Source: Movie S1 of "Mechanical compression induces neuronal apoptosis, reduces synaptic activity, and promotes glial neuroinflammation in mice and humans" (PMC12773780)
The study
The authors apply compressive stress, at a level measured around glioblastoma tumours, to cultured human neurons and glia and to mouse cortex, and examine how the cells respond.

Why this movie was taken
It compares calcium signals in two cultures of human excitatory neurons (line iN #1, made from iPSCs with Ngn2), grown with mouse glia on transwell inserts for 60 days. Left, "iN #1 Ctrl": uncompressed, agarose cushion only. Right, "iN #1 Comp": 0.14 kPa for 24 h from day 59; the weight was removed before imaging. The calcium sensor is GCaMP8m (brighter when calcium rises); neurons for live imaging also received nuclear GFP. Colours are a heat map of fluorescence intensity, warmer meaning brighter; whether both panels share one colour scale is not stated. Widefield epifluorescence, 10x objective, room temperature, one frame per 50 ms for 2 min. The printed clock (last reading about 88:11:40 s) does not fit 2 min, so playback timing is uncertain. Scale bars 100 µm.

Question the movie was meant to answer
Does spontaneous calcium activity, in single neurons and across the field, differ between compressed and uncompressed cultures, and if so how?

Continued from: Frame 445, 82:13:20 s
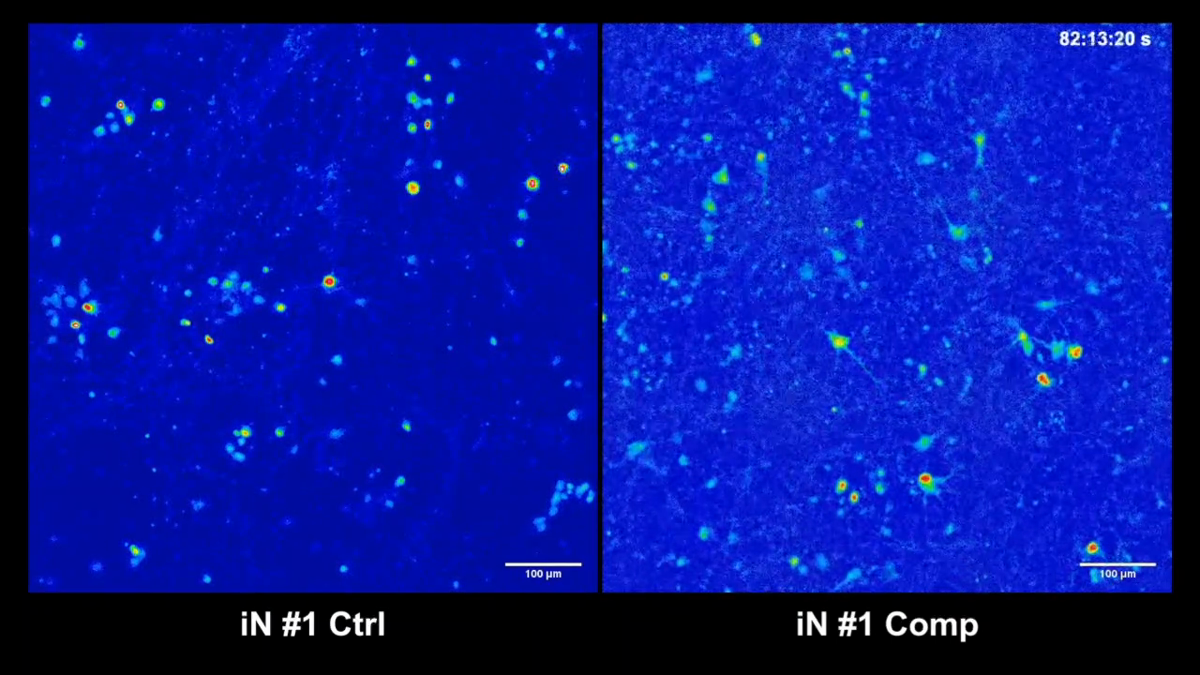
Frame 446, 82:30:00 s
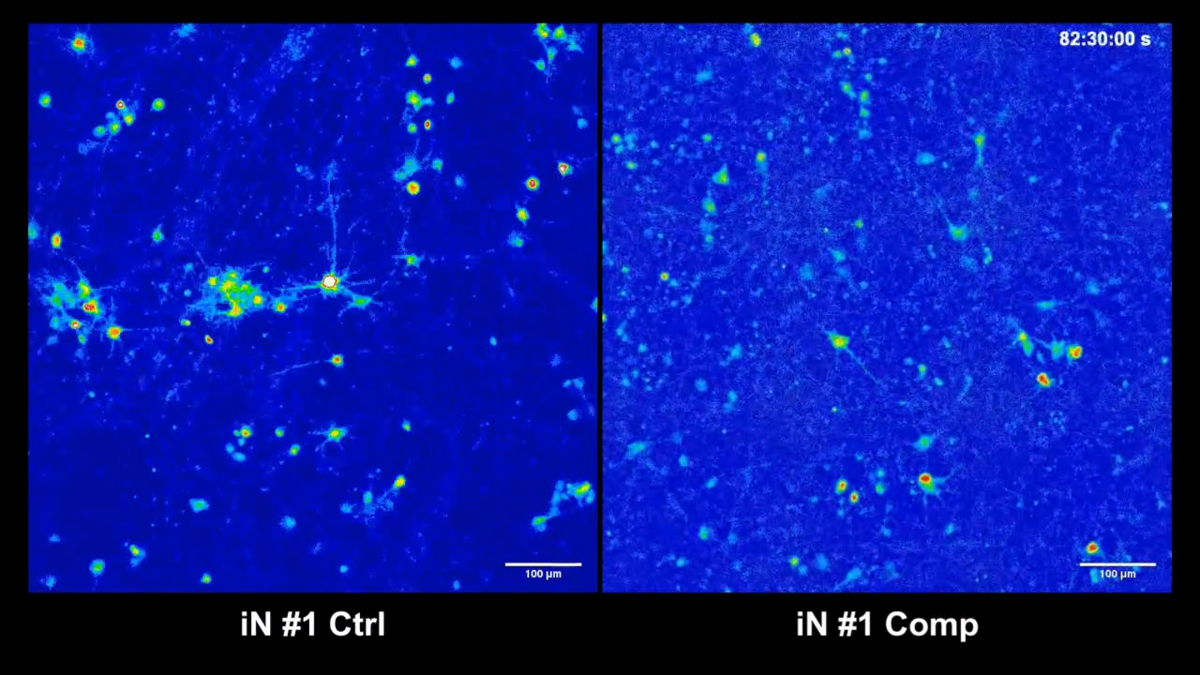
The control network fires a sixth burst. Within about 0.4 s, if the clock scales evenly, calcium rises in the left and central clusters, the large neuron and its branches, the neuron below with its long process, and cells near the top and lower right. The upper-left group gains only modestly, again fitting later recruitment. Two compact bodies beneath the central cluster stay almost unchanged, as expected for steady nuclear GFP or inactive cells.

The right-edge neuron that had just brightened does not climb further, while a cell beneath it now joins. Its spike came one step before this burst and may have helped trigger it. The same cell also fired without consequence in two earlier pauses, joined the fourth burst, and stayed silent through the second, third and fifth. It is therefore neither necessary nor sufficient for ignition, and chance timing or a better-recovered network could equally explain the order. The gap since the fifth burst is about 25 s, so the gaps now run 24, 14, 25 and 25 s.

Compressed somata and processes stay level, leaving one field-wide burst against the control's six.

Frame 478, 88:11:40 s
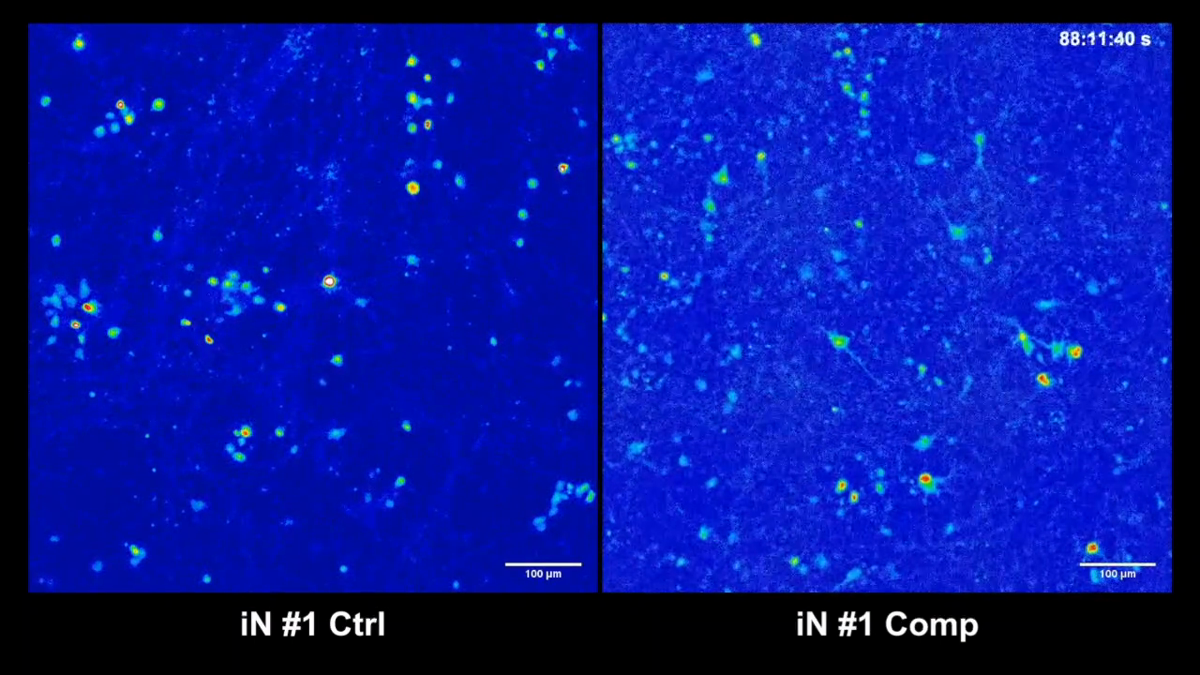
The control network completes its sixth burst, rebounds once, and then clears its calcium. For about the first second, if the clock scales evenly, calcium still climbs: the upper-left group joins strongly, and a neuron in the small cluster below the centre, barely visible before, lights up. This supports recruitment that starts centrally and reaches some cells late. Branches and somata then dim, but about 2 s after the peak the central and left clusters and the large neuron's branches brighten again, more weakly, before the final decline. The spacing matches the rounds of the fifth burst, so renewed firing again prolonged this one, though for one fewer round. Depression probably stopped it sooner by chance, as the preceding pause was much the same. The large neuron's processes are mostly lost from view within about 4 s.

Compressed somata and processes stay level to the end. Over the movie, six control bursts, the first already under way at the start, stand against one partial compressed burst and a few local transients. Compression therefore probably makes network ignition rarer and recruitment weaker without abolishing synchrony. One field per condition cannot separate weaker synapses, lower excitability or fewer active neurons.

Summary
Glutamatergic neurons excite one another, so firing spreads into network bursts. GCaMP8m reports the calcium entering during spikes, and clearance is slower. The control network was already bursting at 00:00:00 and rebounded once before clearing. It burst again by clock 17:55, 35:25, 45:25, 63:45 and 82:30. If the clock scales evenly to 2 min, the intervals were about 24, 14, 25 and 25 s. Clusters and branches filled with calcium within about a second, then dimmed over several seconds, with a slow tail. The fifth burst rebounded twice before 68:20 and the sixth once before 88:11, with rounds about 2 s apart. Neurites reappeared in place each time, so they had dimmed, not retracted. Between bursts, a few cells fired alone.

Compressed neurons stayed mostly level. Two fired together before 15:50, and single cells gave transients before 31:06 and 45:08. One partial field-wide burst rose within about 0.8 s before 79:26 and had largely cleared by 82:13. Synaptic recovery plus chance ignition probably sets the control rhythm; compression probably makes ignition or recruitment harder.

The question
Yes, for these two fields: compressed neurons showed less spontaneous calcium activity, individually and together. The control had six field-wide bursts (frames 00:00:00, 17:55, 35:25, 45:25, 63:53 and 82:30), separated by low-calcium pauses (17:21, 35:00 and 59:35). The compressed field had one partial burst (79:26), one event shared by two cells (before 15:50) and few single-cell transients (31:06, 45:08), so synchrony became rare but was not abolished. About two fifths of clearly visible compressed somata joined their burst, against about two thirds in the control's fifth.

The movie answers only partly. It shows one field per condition, the shared colour scale is unconfirmed, and the compressed signal is grainier, so weak transients may be hidden. Resting calcium cannot be compared. Fewer active neurons, weaker synapses, lower excitability and poorer sensor expression remain unseparated.

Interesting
First, the central region and large neuron often gained calcium before the upper-left group, most clearly at 35:25 and 63:45. They may form an ignition hub. I am moderately sure of the order, less of the cause. Onset maps from raw 50 ms frames, then optogenetic silencing or stimulation of central cells, would test it.

Second, the number of rounds varied after similar pauses: the third burst held one plateau (35:25 to 38:53), the fifth rebounded twice (68:20) and the sixth once (88:11). The difference is clear; the cause is my guess. In models of other Ngn2 networks, synaptic depression fragments bursts, and asynchronous release, NMDA currents or facilitation sustain several fragments (PMC11589196). Patch recordings with EGTA-AM, which reduces asynchronous release, or an NMDA receptor blocker could separate these.

Third, the compressed burst (79:26) engaged neurons with visible processes and some compact cells, while many compact somata stayed level. Compression may have disconnected or silenced some cells, or those somata may carry mostly nuclear GFP. I am fairly sure recruitment was partial, unsure why. Glutamate puffs or field stimulation, followed by viability, MAP2 and synapse staining of the same cells, would separate these explanations.

